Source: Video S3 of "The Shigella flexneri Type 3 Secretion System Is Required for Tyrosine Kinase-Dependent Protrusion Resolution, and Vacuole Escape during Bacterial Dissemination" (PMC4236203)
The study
The authors infect monolayers of the human intestinal cell line HT-29 with Shigella flexneri (serotype 2a, strain 2457T) and track individual bacteria, to test what the Type 3 Secretion System (T3SS) does in spread between cells.

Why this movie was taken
It shows the conditional T3SS mutant, ΔmxiG/pmxiG (Ara withdrawal). MxiG is a core part of the T3SS needle apparatus. The mutant carries mxiG under an arabinose-inducible promoter; arabinose was present for the first 30 min so bacteria could invade, then removed, with gentamicin added to kill extracellular bacteria. Other videos show wild type. Yellow: plasma membrane (membrane-targeted YFP in the host cells). Blue/cyan: bacteria (IPTG-induced CFP). Single panel, spinning-disc confocal; z-stacks were taken every 5 min from 2.5 h post infection for at least 180 min, and representative images are merged stacks without the basal membrane planes. 36 frames, 5 min apart; no clock is printed. Scale bar 5 µm.

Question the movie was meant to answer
Where do bacteria of this strain go over time relative to the host cell membranes, and do their number and surroundings change?

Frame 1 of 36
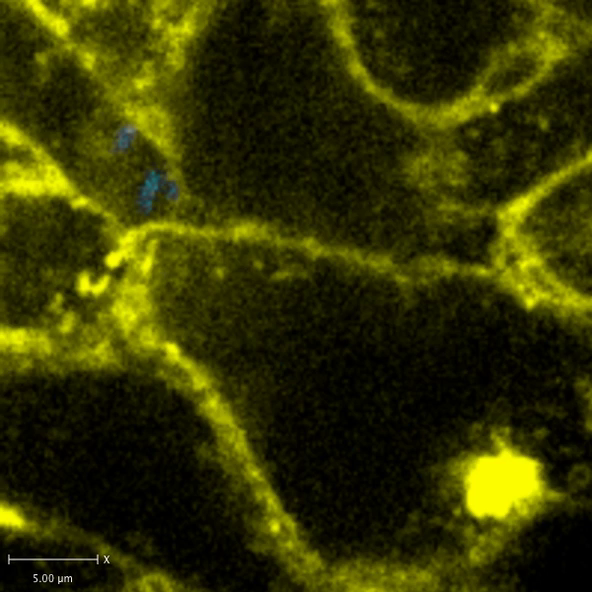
These HT-29 cells form a tightly packed epithelial sheet, and membrane-targeted YFP outlines the contacts where neighbours press together. In other work, Shigella uses its T3SS to enter such cells and break out of the entry vacuole, then IcsA on the bacterial pole recruits host N-WASP and Arp2/3 to build an actin tail. The moving bacterium pushes the plasma membrane into the adjacent cell as a protrusion, which pinches off into a double-membrane vacuole that must be ruptured before the bacterium reaches fresh cytosol. Here the bacteria were allowed to make MxiG for entry and then deprived of arabinose, so needles should become scarcer as they grow and divide. The test is which step of spread fails without them.

At about 2.5 h after infection, a small group of CFP-expressing bacteria, probably two or three, sits in a narrow part of one cell, close to a junction where several cells meet. No distinct YFP rim encloses them, so they are probably free in the cytosol, having escaped while T3SS was still available; a thin or weakly labelled membrane cannot be excluded. The bright curved YFP structures in the neighbouring cell contain no detectable CFP, so they are more likely membrane folds or endosomes than bacterial vacuoles. A single frame cannot show whether the bacteria are moving.

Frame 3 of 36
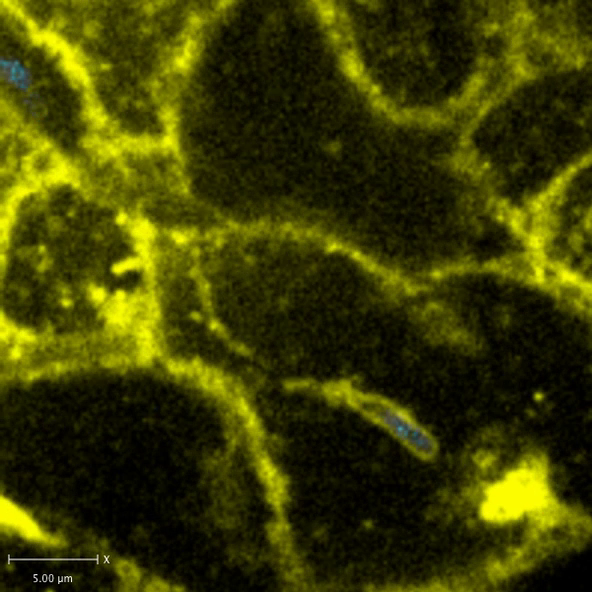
One Shigella has pushed out of its host cell and into the large neighbouring cell, so this bacterium, despite arabinose withdrawal, still does the mechanical part of spread. Five minutes after the first frame it already sits at the tip of a long YFP-lined protrusion whose stalk curves back toward the junction where the bacteria were grouped. One of that group probably made it, though the crossing fell between frames.

Over the next five minutes the tip advances about 5 µm. The CFP-free sleeve behind the bacterium, which probably holds its actin tail (actin is unlabelled), narrows to a thin strand, as if the tail were disassembling and the membrane collapsing. The stalk now looks interrupted, which could be early scission or a stretch outside the imaged planes. The rim should contain both donor and recipient membranes, unresolved here.

The remaining bacteria move several micrometres away within their own cell, still without a distinct rim, which supports cytosolic residence.

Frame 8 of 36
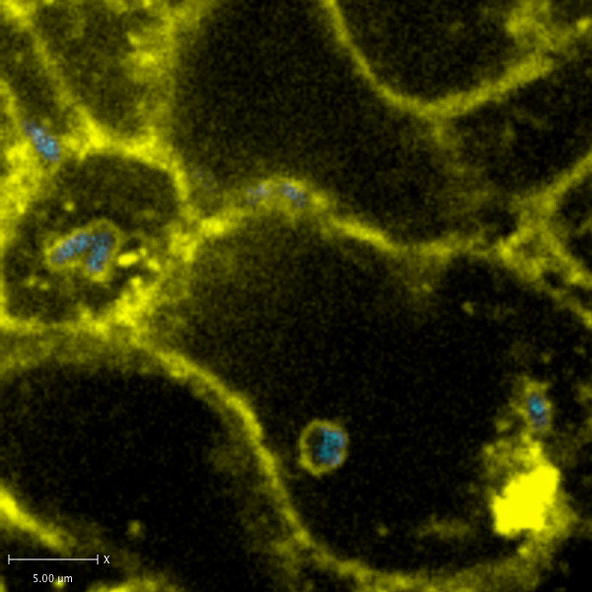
The mutant carries its first protrusion through to a closed compartment, and the two enclosed bacteria that can be followed have not broken out. In the large cell, the long stalk is gone within five minutes, supporting the collapse suspected earlier. The bacterium keeps a folded tail of YFP membrane, which for two frames bridges to the nearby cell border. Only by the last frame, about 20 minutes after stalk loss, does the compartment stand free and round. In other work, a collapsed protrusion stays tethered to the donor cell as a vacuole-like protrusion before becoming a true vacuole [PMC4786538]; the bridge may be such a tether or mere contact. The rim looks continuous, so the bacterium has probably not reached the cytosol. This does not yet point to needle shortage: in this study's wild-type movie, one bacterium stayed membrane-bound for about an hour after its protrusion appeared.

A second bacterium pushes from the junction into the small neighbouring cell. Its long protrusion shortens into a compartment that now holds two rods at an angle, probably after division, though a second entrant is possible; whether it has been cut off is unclear. Another rimmed bacterium appears beside the bright YFP mass, its origin unseen. Others lie along cell borders, where any enclosing membrane is hard to distinguish.

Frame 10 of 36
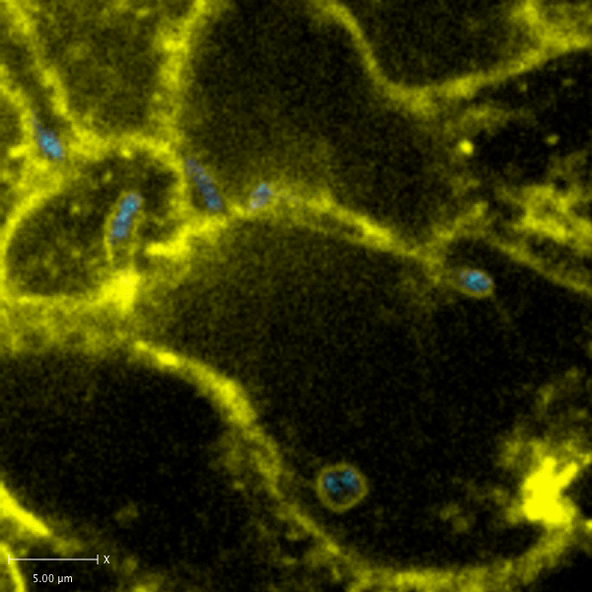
The first bacterium in the large cell remains enclosed. Its vacuole drifts about 2 µm through the cell, and the YFP rim stays round and closed about 40 minutes after its protrusion was first seen. That is still shorter than the roughly one-hour enclosure of the bacterium in this study's wild-type movie, so slow rupture and failed rupture cannot yet be told apart. Its CFP signal now looks paired, which could mean division inside the vacuole or a tilted rod.

A rimmed bacterium appears near the large cell's upper border as the one by the bright YFP mass disappears. It may be the same bacterium carried about 7 µm in five minutes inside its membrane, or a new arrival from the border.

In the small cell, two rods still share a compartment after five minutes, but by the next frame one rod lies in a sleeve leading to the cell border. The compartment may therefore have stayed connected to the donor cell, unless this is a new protrusion and the pair left the imaged planes. Rods without clear rims persist near the original junction, so a source of further spread probably remains.

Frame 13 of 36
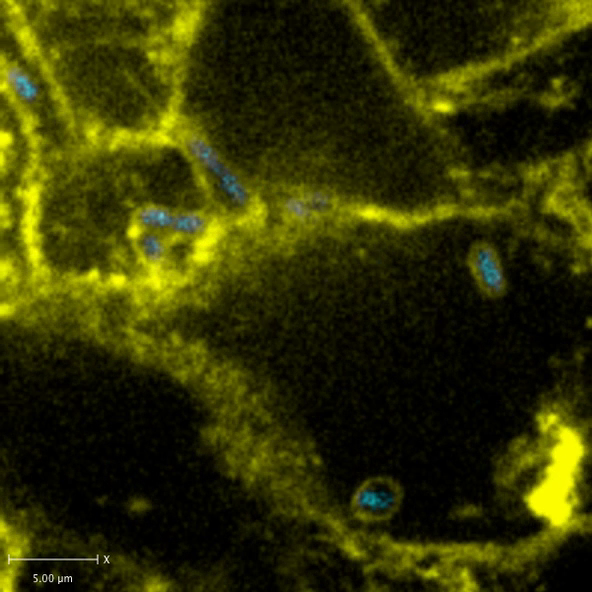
The mutant still forms and resolves protrusions, but the bacteria then stay enclosed. In the large cell, the rimmed bacterium near the upper border trails a thin YFP strand back to that border for two frames, then lies free of it in a snug, rod-shaped rim. This looks like a recent protrusion undergoing scission, making my alternative of a carried older vacuole less likely, although the strand could have left the imaged planes.

The first vacuole remains closed about 45 minutes after it lost its stalk. Its bacterium changes orientation inside the roomy compartment, so the earlier paired signal need not mean division.

In the small cell, the sleeved rod swings over beside a bright YFP knot, probably folded membrane. Three CFP segments then share a membrane-bounded space, two of them end to end. Division inside the compartment is plausible, but a rod re-entering the imaged planes could also explain the third. The rod by the junction lengthens into two segments and is probably dividing, with no clear rim of its own.

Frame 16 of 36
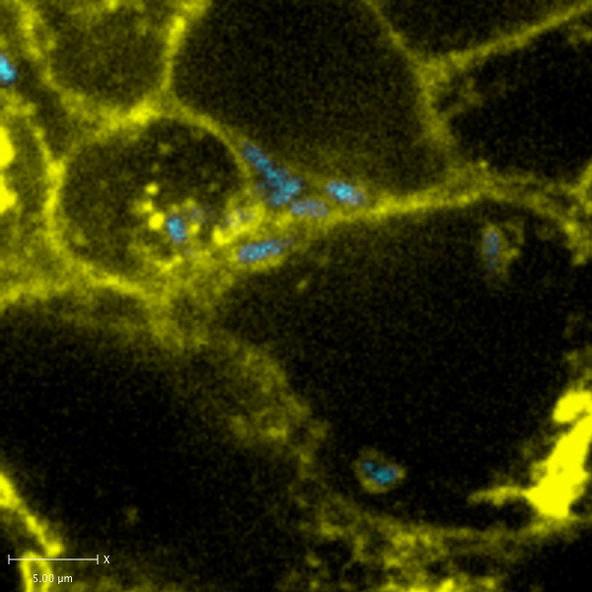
The two *Shigella* in the large cell have still not escaped. The older vacuole remains closed about an hour after it lost its stalk and 70 minutes after its protrusion appeared. The bacterium in this study's wild-type movie was already free about an hour after its protrusion appeared, moving off and leaving scraps of YFP membrane behind; the mutant's delay now begins to suggest a rupture block, although one wild-type bacterium is a thin comparison. The older rim lies closer around a bent or paired CFP signal. The vacuole near the upper border gains folds of YFP membrane beside it as its CFP dims; the bacterium probably tilts or leaves the imaged planes, since no release is visible.

By contrast, the bacteria near the original junction increase from a dividing rod and a faint neighbour to about four rods. They lie without clear individual rims, consistent with continued cytosolic growth, though some may have moved into view. Another rod appears at the large cell's border, perhaps starting a protrusion; its origin is unclear.

In the small cell, the bright membrane knot gives way to scattered YFP puncta around the bacteria. This could be vacuole remodelling, vesicle recruitment or membrane breakage. The rods stay clustered, offering no sign of motile escape, and the fading of two by the last frame need not mean death.

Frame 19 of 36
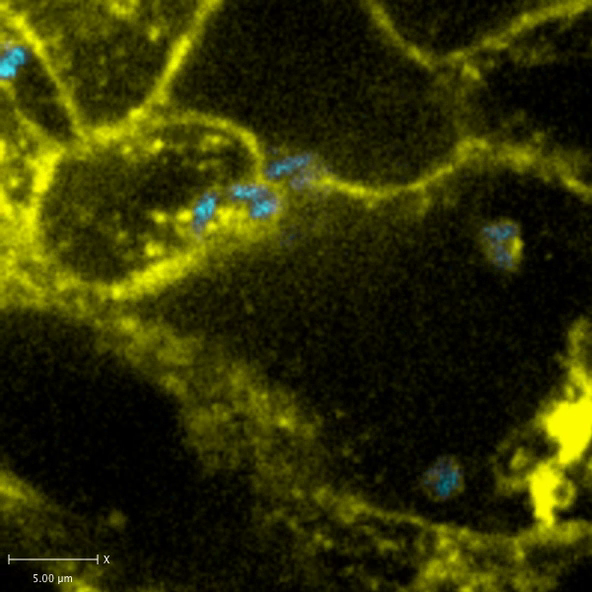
The mutant bacteria in the large cell remain trapped, now about 75 minutes after the first lost its stalk. That older vacuole travels roughly 4 µm toward the bright YFP mass, and its bacterium shifts to one end of the roomy compartment before the rim rounds up again. The rim is fainter at the end but encloses the CFP, so I see no rupture. The drift is slow and leaves no trailing strand, fitting passive transport by the host cell better than actin-based motility.

In the upper vacuole, CFP returns after dimming twice, supporting tilt or focus rather than loss. Two segments now lie at an angle in a wider compartment, perhaps from division without escape.

Near the junction, the rods rearrange without a clear net increase. The one at the large cell's border fades without making a visible protrusion, so my suggestion that it was starting one gains no support. In the small cell, a rod stays among YFP puncta, with no sign of motile escape.

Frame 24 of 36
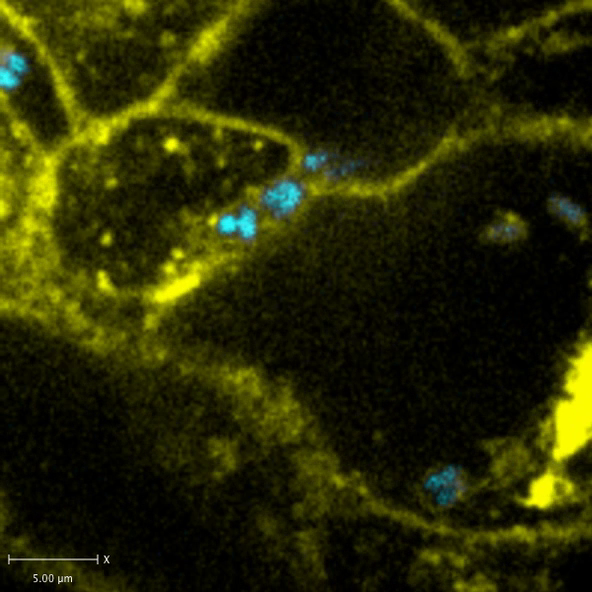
The upper vacuole in the large cell appears to split in two, each part carrying one *Shigella*. The two angled segments first separate within 10 minutes, one in a distinct rim and the other at its edge. They then lie side by side in what look like individual YFP rims, and end about 3.5 µm apart. This supports division without escape, probably followed by host-driven fission of the vacuole. The departing rod's rim is thin, so escape is not fully excluded, but it moves slowly and pushes out no protrusion.

The older vacuole shifts about 2.5 µm toward the bright YFP mass, nearly touching it, and back. Its CFP is broader and more lobed about 100 minutes after it lost its stalk, covering about 2 µm² where it had covered little more than 1 µm², suggesting growth or division inside, though tilt could contribute. Its rim is faint, but no release is visible.

In the small cell, one rod becomes a tight pair, probably by division, and stays put as nearby puncta thin out. Bacteria can apparently still multiply while spread stalls.

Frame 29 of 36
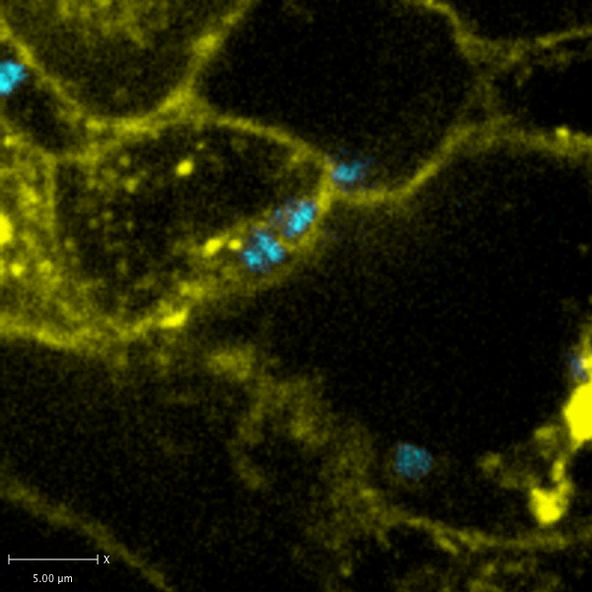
The trapped *Shigella* keep growing but go nowhere, as expected of bacteria that can divide inside a vacuole but cannot open it. In the large cell, the oldest vacuole moves about 4 µm away from the bright YFP mass in the first five minutes, then drifts partly back. Its compact CFP at first resolves as two rods lying side by side and shows up to four lobes in some frames, strengthening the case for division inside, though tilt changes the count. The rim is very faint, but about two hours after the stalk was lost the bacteria have not dispersed.

The two upper vacuoles move toward the cell's far side. One leaves view, and faint CFP then appears against the bright YFP mass. This may be one of them, carried there by the host cell.

In the small cell, the tight pair and its neighbour end as two lobed clusters of about four segments each, lying in YFP-rich pockets beside the border. This suggests separate vacuoles filling by division, so the neighbour, which I may have counted as cytosolic, is probably enclosed too. The rod just across the junction fades and returns, so its loss from view is not death.

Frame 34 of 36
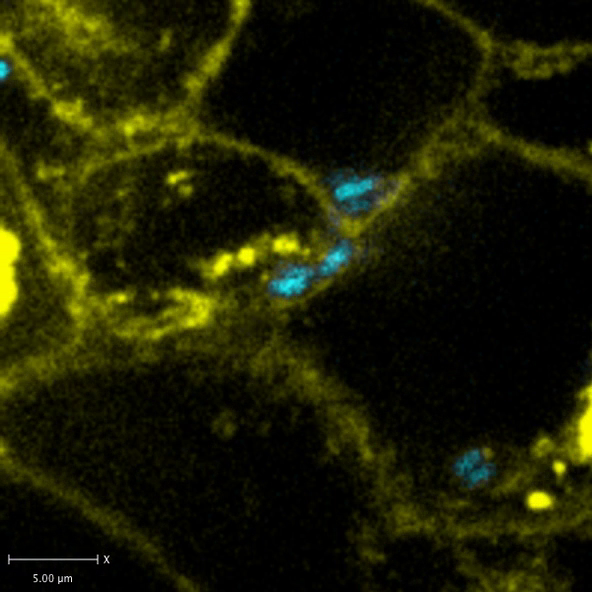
The trapped *Shigella* still do not spread. In the large cell, the oldest vacuole's bacteria shuttle back and forth in steps of about 1 to 4 µm and end roughly 3 µm closer to the bright YFP mass. Reversals without a trailing sleeve fit host transport or cell movement better than an actin tail. Its rim is barely resolved, but the CFP segments stay together about two and a half hours after the stalk was lost, as expected if the membrane still holds them.

In the small cell, both clusters shift about 2 µm along with the junction, so the epithelium is probably carrying them. Their apparent segments fall from about four each to one or two, so my earlier count was a weak measure of division. YFP puncta line up beside them, perhaps endosomes or membrane remnants, with no evident release.

The bacterium across the junction nearly disappears for three frames, then returns brighter with fainter neighbours. Focus explains this better than sudden growth, and no new protrusion forms.

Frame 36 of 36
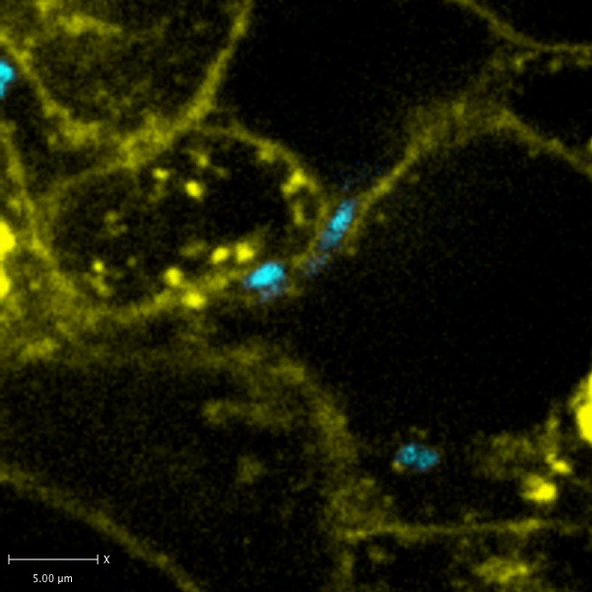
The trapped *Shigella* end the movie still confined. In the large cell, the oldest vacuole reverses again and drifts about 3 µm away from the bright YFP mass. Its CFP stays in one compact, two-lobed body with only scraps of YFP resolved around it. A held-together group about 160 minutes after the stalk was lost fits failed rupture, though the faint rim cannot prove an intact membrane.

Around the small cell, the YFP puncta briefly form a nearly continuous line joining the cell outline, then scatter, probably as endosomes or folded membrane shifting through the imaged planes. The rods now lie along the border itself, so I may have placed them inside this cell too confidently. The cluster across the junction brightens and then nearly vanishes, so the remaining border rod's identity is uncertain.

Overall, the bacteria could enter neighbours and probably divide, but showed no visible escape. Attributing that block to T3SS loss requires comparison with wild type.

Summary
Shigella normally spreads by driving an actin-powered protrusion into a neighbouring cell, being cut off inside a double-membrane vacuole and breaking out. Here, after arabinose withdrawal, the bacteria managed the first two steps without visible escape. At the start (2.5 h post infection), two or three rods lay near a junction, probably in cytosol. By 5-10 min, one had entered the large neighbouring cell in a long YFP-lined protrusion. Its stalk was gone by 15 min, a membrane bridge to the cell border remained at 25-30 min, and by 35 min it lay in a free, round vacuole. That vacuole had a closed rim at 45 and 75 min. A second bacterium appeared to follow the same route near the upper border by about 60 min. Bacteria beside the junction became more numerous by 75 min, probably by division. From about 90 to 115 min the upper vacuole seemingly split. Over the last hour, trapped bacteria shuttled by a few micrometres, probably carried by the host, and at 175 min the oldest group remained compact, though its rim was barely resolved.

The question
Partly answered. Bacteria moved from the source cell into neighbours and became enclosed by host membrane: frames 2-8 show the first transfer, and frame 13 the upper bacterium free of its strand. Neither followed bacterium visibly escaped, and the oldest stayed clustered through frame 36, 170 min after its protrusion was first seen. The wild-type movie shows what escape looks like: about 60 min after its protrusion appeared, the rim broke into scraps and the rod moved about 4 µm clear of them. Nothing like this is seen around the followed mutants. In other work, T3SS-deficient mutants completely fail to escape these vacuoles [PMC8903249]. The T3SS also supports the earlier step of protrusion resolution [PMC4786538], and another movie of this same strain is presented as protrusion failure, so the resolution seen here may have used needles left from the arabinose period.

Numbers probably rose, most clearly near the junction by frame 16, but focus changes prevent a reliable count. CFP in the junction rods also brightened more than twofold over the movie, making later bacteria easier to see. Resolution in the small cell is uncertain. The late rim is too faint to prove an intact vacuole, and blaming T3SS loss needs more than one wild-type example and an arabinose-maintained control.

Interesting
The oldest vacuole changes from roomy and bright-rimmed (frame 10) to barely outlined (frames 29-36). Its YFP fell by roughly 60% from frames 7-9 while cell borders fell by about 25%, so bleaching alone is unlikely. The host may be removing or degrading YFP-marked membrane as the vacuole matures; late rupture, stretching of the membrane around more bacteria or focus could also explain it. Confidence is moderate for the fading, low for its cause. LAMP1 and galectin-3 reporters would separate maturation from rupture.

The upper vacuole seems to become two, each with one bacterium (frames 19-24). Division followed by host-driven membrane fission would let bacteria multiply without sharing one enlarging space. Confidence is moderate to low. Faster full-volume imaging, with dynamin or microtubule motors inhibited, could test this.

Clear new protrusions are seen only in roughly the first hour, although bacteria remain near the junction. The junction bacteria may be enclosed, may have lost actin motility as needles became scarcer, or may simply be too few for frequent protrusions. Confidence is low. An actin reporter, a cytosol-exposure reporter and timed arabinose restoration could distinguish these.

